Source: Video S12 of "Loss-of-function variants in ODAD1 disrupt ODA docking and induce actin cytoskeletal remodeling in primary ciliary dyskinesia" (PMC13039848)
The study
The authors examine patients with primary ciliary dyskinesia, an inherited disorder of motile cilia, who carry variants in ODAD1. This gene encodes part of the complex that attaches outer dynein arms (motor proteins) to the microtubules of cilia. They study nasal cells, and cultures grown from them, to test what the variants do to cilia and to the epithelium.

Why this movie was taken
It is one of a set of high-speed recordings of air-liquid interface (ALI) cultures from a healthy control and patients. This one is from patient PCD-3, homozygous for the frameshift variant c.705_706insGCAG, with no drug treatment described. Cultures were analysed on Day 24 of differentiation, after mucus removal, in M199 medium at 37 °C. Label-free differential interference contrast, 60× oil objective, single greyscale panel; no fluorescent marker. Recorded at 255 frames per second according to the methods; no clock is printed. The file has 2000 frames but only about 500 distinct ones, so many are repeats and true time per file frame is uncertain. Scale bar 20 µm.

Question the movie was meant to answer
Do the cilia in this culture move, and if so, where, in what pattern and how fast?

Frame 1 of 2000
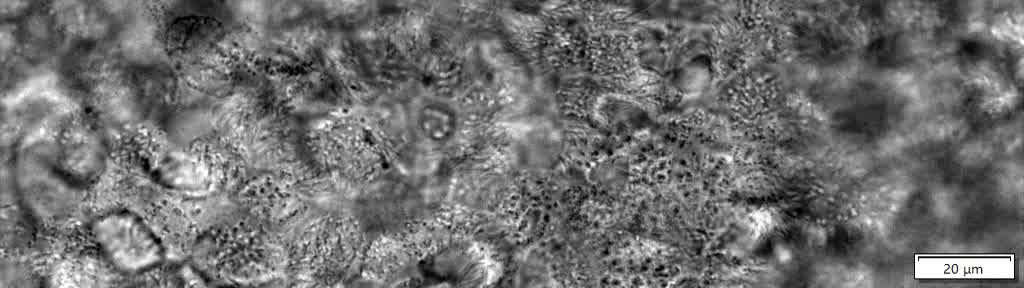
This is a nasal epithelium regrown at an air-liquid interface and viewed onto its apical surface. Its multiciliated cells each carry a few hundred motile cilia, among secretory cells and above basal cells. In a healthy culture, outer dynein arms supply much of the power that slides the microtubule doublets. The cilia then bend roughly ten or more times a second, and their coordinated waves move mucus. ODAD1 belongs to the docking complex that holds those arms on the doublets. This patient's homozygous four-base insertion shifts the reading frame, so the cilia probably lack functional ODAD1 and most outer arms, leaving inner arms as the main motors. The recording tests whether any beating remains.

The culture has clearly differentiated and built cilia: dense stippling across the middle of the field fits cilia seen nearly end-on, and the fine hair-like strokes nearby fit shafts lying obliquely. Their orientation varies between patches, which hints at poor alignment, though one instant cannot separate resting posture from beat phase. Rounded bodies from about 7 to 15 µm across, and one near 20 µm, are probably shed or bulging cells. The blurred flank probably lies outside the focal plane, so its lack of visible cilia does not show that it is unciliated. Motility cannot yet be judged.

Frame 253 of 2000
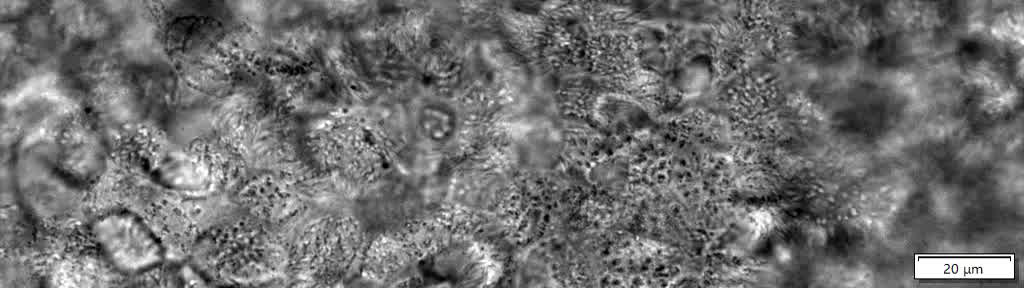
The cilia are essentially immotile over this interval. Individual dark tips in the end-on patches keep the same positions relative to their neighbours, and the obliquely lying shafts keep the same lean. Beating cilia would sweep several micrometres and scramble this pattern; sampling in step with a beat could hide it, but hardly across so many cells at once.

The differing orientations between patches therefore probably reflect resting posture rather than beat phase. Rounded bodies also stay put and may be attached to the surface. The fluid is not quite still, however: over the blurred flank, tiny specks each shift about 1 µm, nearly all the same way, obliquely along the border of the focused epithelium and away from it. That shared direction suggests a slow drift of the overlying medium. Its source is probably not these cilia, since none in focus moves.

This fits a motor failure in cilia that were nevertheless built: without ODAD1-dependent docking, outer arms are probably missing, and the remaining inner arms seem unable to sustain a beat. The interval lasts at most about a second, so rare or slow movements remain possible.

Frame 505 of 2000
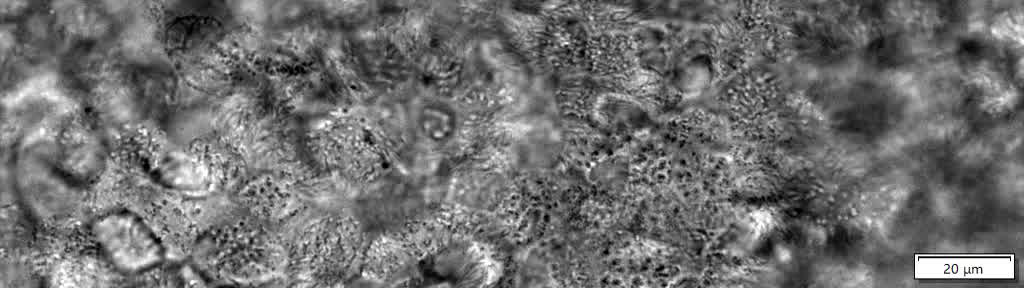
The cilia remain immotile in this interval, which lasts between about a quarter of a second and a second depending on how the repeated frames are counted. Even around a bright bulging cell, the neighbouring ciliary tips keep their arrangement and the faint differences build up in no direction. This weakens the idea of weak twitching there, though very small movements of single cilia could still be missed.

The stillness spans patches with upright and with leaning cilia, so it does not depend on how a cell's cilia are oriented. A defect shared by all axonemes, such as lost outer-arm docking, would explain this. The movie alone cannot exclude a culture-wide cause such as ATP shortage. The study's control culture does beat across its field, which argues against the shared recording conditions as the cause.

The rounded bodies stay in place, but the specks over the blurred flank move about another micrometre along the same oblique course. A steady shared drift past motionless cilia looks like passive movement of the medium, perhaps left over from washing or driven by warmth, although beating cells outside the field could also cause it.

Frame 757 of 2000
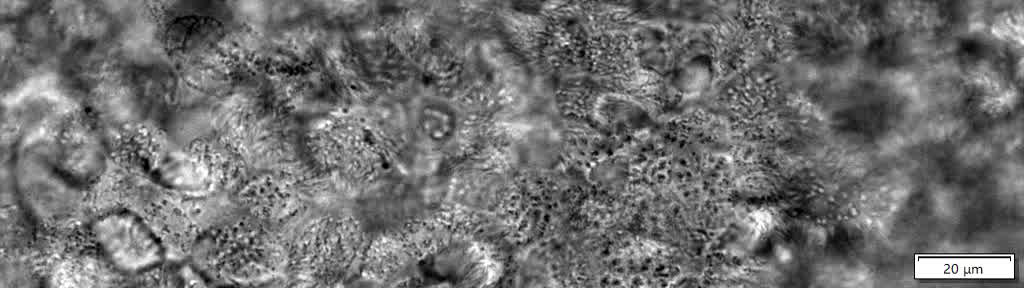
The cilia stay immotile in this interval. Around the large rounded cell that bulges from the surface, the neighbouring ciliary tips keep their spacing, and the faint differences there are no larger than flicker between samples. Around frames 513–533 the focused cells and their cilia jump together by about 0.1–0.2 µm and return, so this is a knock to the stage and not a twitch.

The blurred regions add some evidence. Cilia beating above or below the focal plane should make the blur shimmer, yet its light and dark patches hold steady, so hidden vigorous beating is unlikely there, although blur could conceal small movements. Specks continue their slow shared drift over the flank, about 1 µm each, but the focused cilia do not sway with it, as they might if strongly beating neighbours were driving fluid past them.

The recording so far covers roughly 0.75–3 seconds, enough for at least seven beats at a healthy rate of about 10 per second. A brief pause between beats is therefore an unlikely explanation across so many cells. Sustained failure of dynein-driven bending remains more probable, though the movie does not show which arms are missing.

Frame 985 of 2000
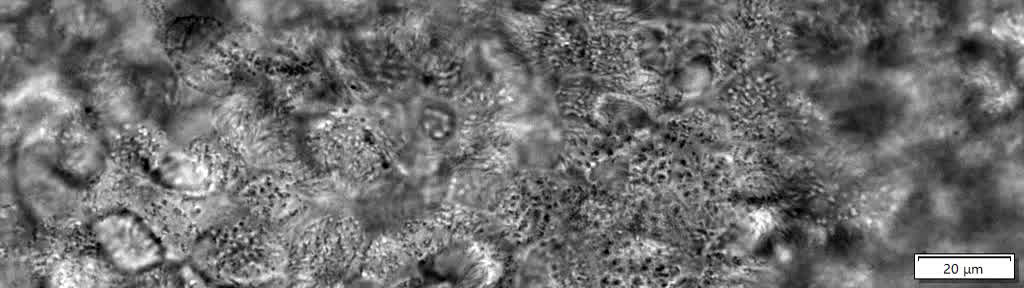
The cilia remain immotile through this interval of roughly 0.2–0.9 seconds, and the stillness now extends to the epithelium's blurred flank. There, a brush-like patch that may be a partly focused tuft of cilia keeps the same strands throughout. If it is ciliated, its axonemes are as inactive as those in the focused patches, which keep their tip spacing and lean.

What does move is above or between these still structures. Dark specks about a micrometre or less across travel roughly 1 µm over the flank in the same oblique direction, and some become darker and more compact as they go, probably because they come into focus. Motors inside a cell can carry granules this fast, but a shared course across tens of micrometres fits free particles in slowly drifting fluid better. This is weak transport: mucus in a healthy human bronchial culture was carried at about 55 µm per second in other work (PMC12832454), against about 1 to 5 here, depending on how repeated frames are counted. With no stroke in view, the drift is probably passive. The longer record, about 1–4 seconds in all, further favours sustained loss of beating over a pause.

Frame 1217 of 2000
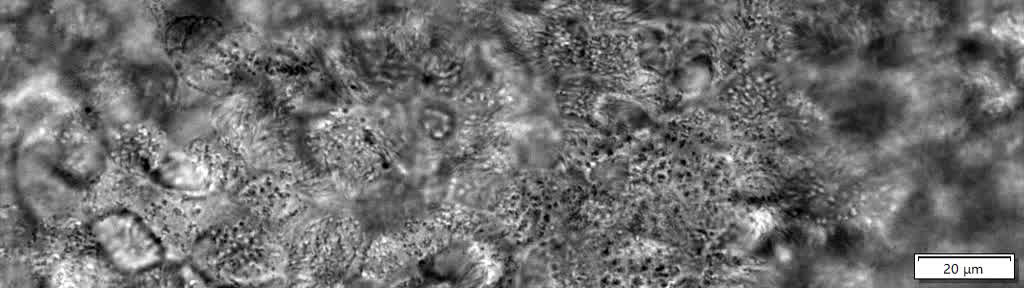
The cilia remain immotile in this interval of roughly 0.2–0.9 seconds. At the margin between the focused epithelium and a blurred dark area, bright ciliary tips or surface granules keep their places. The faint changes inside the dark area have a blockiness that points to compression rather than moving cilia. The upright and leaning cilia elsewhere hold their arrangement too, while specks over the outer flank drift about 1 µm further on their shared course. Two specks at the opposite blurred edge also creep in a similar direction, more slowly, so the drift is probably a movement of the bathing fluid as a whole and not a local current raised by one group of cells.

The record now spans about 1.2–4.8 seconds without a visible stroke, even from an isolated cell. In other work, airway cilia with ODAD1 mutations were mostly immotile, with a few beating stiffly (PMC8835943), whereas *Chlamydomonas* mutants without outer arms and their docking complex still swim slowly and jerkily (PMC5349678). This culture fits the severe end of the human range: any inner arms present probably cannot start or sustain bending alone. Very small twitches of single cilia, or beating outside this field, remain possible.

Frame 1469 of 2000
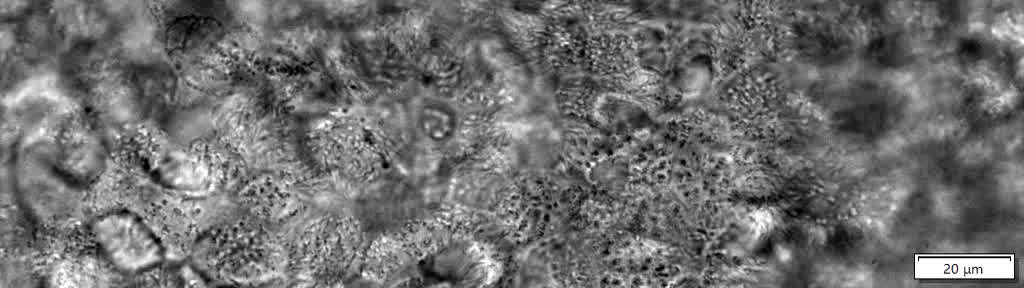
The cilia remain immotile in this interval of roughly 0.25–1 second. In the end-on patch, the dark tips keep their spacing, and the fan of curved shafts beside the bright bulging cell holds its lean. The slight differences there come and go without direction, so they are not a twitch. The record now spans about 1.4–5.8 seconds, long enough for at least 14 beats at 10 per second.

Neighbouring patches also keep their different leans, which supports reading these as resting postures. In other ciliated epithelia, the flow that beating cilia create helps align their basal bodies. Lost motility could therefore leave these cells poorly aligned, but that is a guess: lean does not reveal basal-body orientation, and healthy ALI cultures can also align poorly. The specks over the blurred flank keep drifting at an unchanged pace, about 1 µm in this interval. With no stroke visible, nothing shows that the cilia drive them, which fits failed dynein-driven bending in cilia that were nevertheless built.

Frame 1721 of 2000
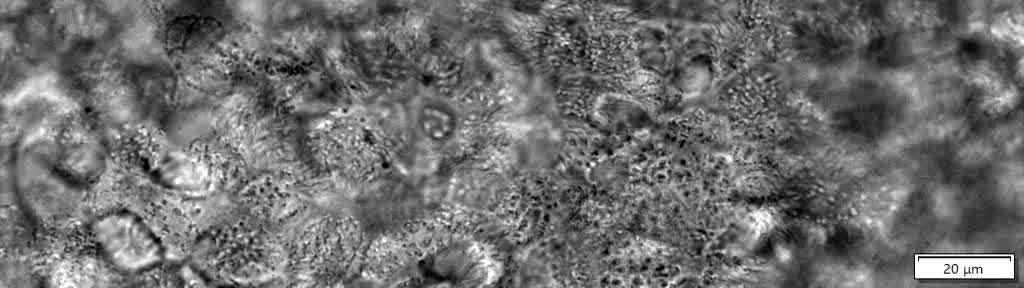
The cilia remain immotile in this interval of roughly 0.25–1 second. In the focused epithelium, the end-on tips keep their spacing and the leaning shafts keep their tilt. On the blurred flank, a bright, rough-textured patch, perhaps a raised cell surface or leftover mucus, keeps its outline and internal texture. Specks close beside it meanwhile drift about 1 µm, as before, so fluid is slipping past a patch that stays put. If that patch is mucus, the slow drift is not carrying it along, probably because it is stuck to cells.

The record now spans about 1.7–6.7 seconds, time for at least 17 beats at 10 per second, with no stroke seen. This further supports a sustained failure of dynein-driven bending, probably from lost outer-arm docking. In patients with immotile airway cilia, mucus clearance depends largely on coughing and airflow; this movie shows the absence of beating but does not measure clearance.

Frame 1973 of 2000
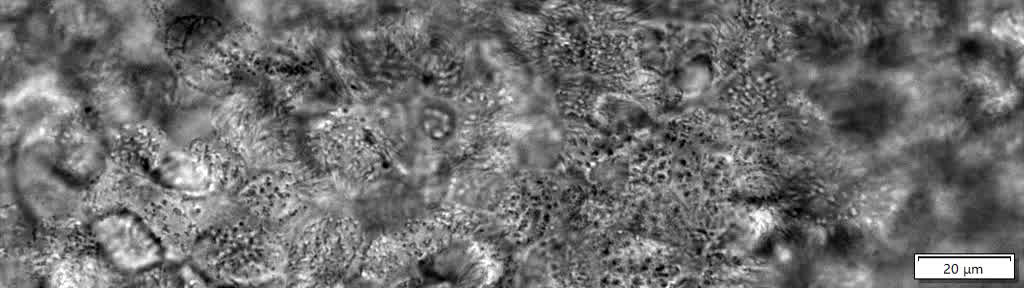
The cilia stay immotile to the end of this interval of roughly 0.25–1 second. Between the bright bulging cell and the neighbouring ciliated cells lies a smooth patch, probably the surface of a non-ciliated cell or one out of focus. The curved shafts along its edge keep their bend, and the tips or granules around the bulging cell keep their spacing; only faint, blocky flicker crosses the patch. If the patch is bare, these edge cilia have room to swing, so crowding is unlikely to be what holds them still.

The moments sampled span about 1.9–7.7 seconds, time for at least 19 beats at 10 per second, and show no stroke or wave. Specks over the blurred flank have by now travelled about 6–9 µm in a common direction while the tissue beneath moved less than 0.1 µm, so the fluid drifts slowly without visible help from cilia. This patient's cells built cilia that do not visibly beat here, probably because outer arms cannot dock without functional ODAD1. Confirming that needs electron microscopy or dynein staining; rare or very small twitches remain possible.

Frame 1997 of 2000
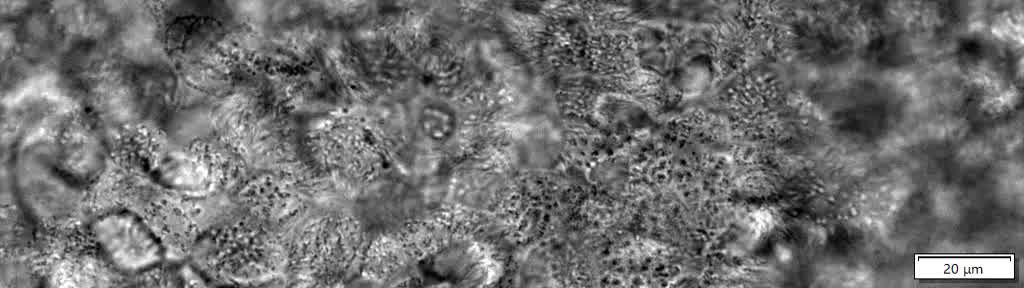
The cilia remain immotile through this last, much shorter interval of about 0.02–0.09 seconds, a quarter to nearly all of one healthy beat at 10 per second. The moments compared are only about 4–16 milliseconds apart, close enough to follow a normal stroke through its phases, yet no cilium sweeps even part of one. This further weakens the possibility that sampling in step with a beat hid the motion.

Next to a large rounded body, probably a swollen or shedding cell, the ciliary tips keep their spacing. The dark granule at its edge stays in place, and its outline does not shake as it might if nearby cilia were striking it. Only blocky compression flicker crosses its surface.

This interval alone is too short to exclude slow or rare movements. With the longer record, it supports sustained loss of dynein-driven bending, probably from failed outer-arm docking, which the movie cannot show directly.

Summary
Airway cilia bend when dynein arms slide their microtubule doublets, and coordinated bending moves mucus. ODAD1 helps dock the outer arms, which supply much of the power. This patient's frameshift probably removes functional ODAD1.

The cultured nasal epithelium built many cilia, seen from frame 1 as end-on stippling and leaning shafts, but they did not visibly beat through frame 1997. Tips kept their spacing and shafts their lean in every focused patch, and blurred areas showed no ciliary shimmer. That is about 2–8 seconds, depending on how repeated frames are counted. The longer figure is more likely: the control culture, apparently recorded and exported at the same rate, would then beat at about 8.5 per second, but at an implausible 34 on the shorter count. Eight seconds is time for nearly 80 beats at 10 per second.

One thing did move throughout. Specks over the blurred flank drifted 6–9 µm, steadily and in a common direction, at about 1 µm per second on the longer timing. The tissue shifted less than 0.1 µm. The bathing fluid was therefore probably drifting slowly past motionless cilia.

The cells completed much of ciliogenesis but not motility. Missing outer arms would explain this, though the movie cannot show them.

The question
The movie answers clearly for beating: the focused cilia do not visibly move, so there is no active location, pattern or wave, and their beat frequency is effectively zero. Frames 1, 505, 1217, 1721 and 1997 show the same tip arrangement and leaning shafts. No focused patch moves rhythmically at a beat rate; patches vary in position by only about 0.01–0.03 µm, apart from brief knocks to the whole field such as that near frames 513–533.

It answers only partly for the whole culture. Blurred areas could hide small movements, and tiny twitches of single cilia, rare strokes or active cells outside this field remain possible. The uncertain frame timing does not alter the result. The same recording also appears in the paper's set as the DMSO vehicle movie for this variant (Video S15), so the two are not independent evidence and the culture may have received vehicle. The cause, and whether the variant is responsible, cannot be judged from this recording alone.

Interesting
1. Specks drift together although no cilium in view beats. Left-over or thermal flow is the likeliest cause, but cilia beating outside the field could pull the fluid. Healthy bronchial cultures carried mucus at about 55 µm per second in other work (PMC12832454). Confidence is high in the drift, low in its source. Tracking beads at several heights, before and after poisoning dynein and in a cilia-free insert, would separate these.

2. Neighbouring patches hold different leans. Without ciliary flow, basal bodies may not align, but healthy cultures can also align poorly, and lean is an indirect guide. Confidence is high in the pattern, low in the cause. Mapping basal feet against planar polarity proteins, in control and patient cultures, with and without imposed flow, would test it.

3. Curved shafts beside the bright bulging cell keep their bend throughout. Remaining inner arms might hold doublets in a fixed state, or residual mucus or contact might bend them. Confidence is moderate in the persistent curvature, low in the mechanism. Washing with a mucolytic, then treating permeabilised cilia with ATP or a dynein inhibitor, could separate these.

4. Rounded bodies, about 7–20 µm across, persist among ciliated cells. They could be shedding or stressed cells retained without ciliary clearance, or ordinary culture debris. Confidence is low. Viability dyes, apoptosis and junction staining, and counts in matched controls, with and without washing, would help.

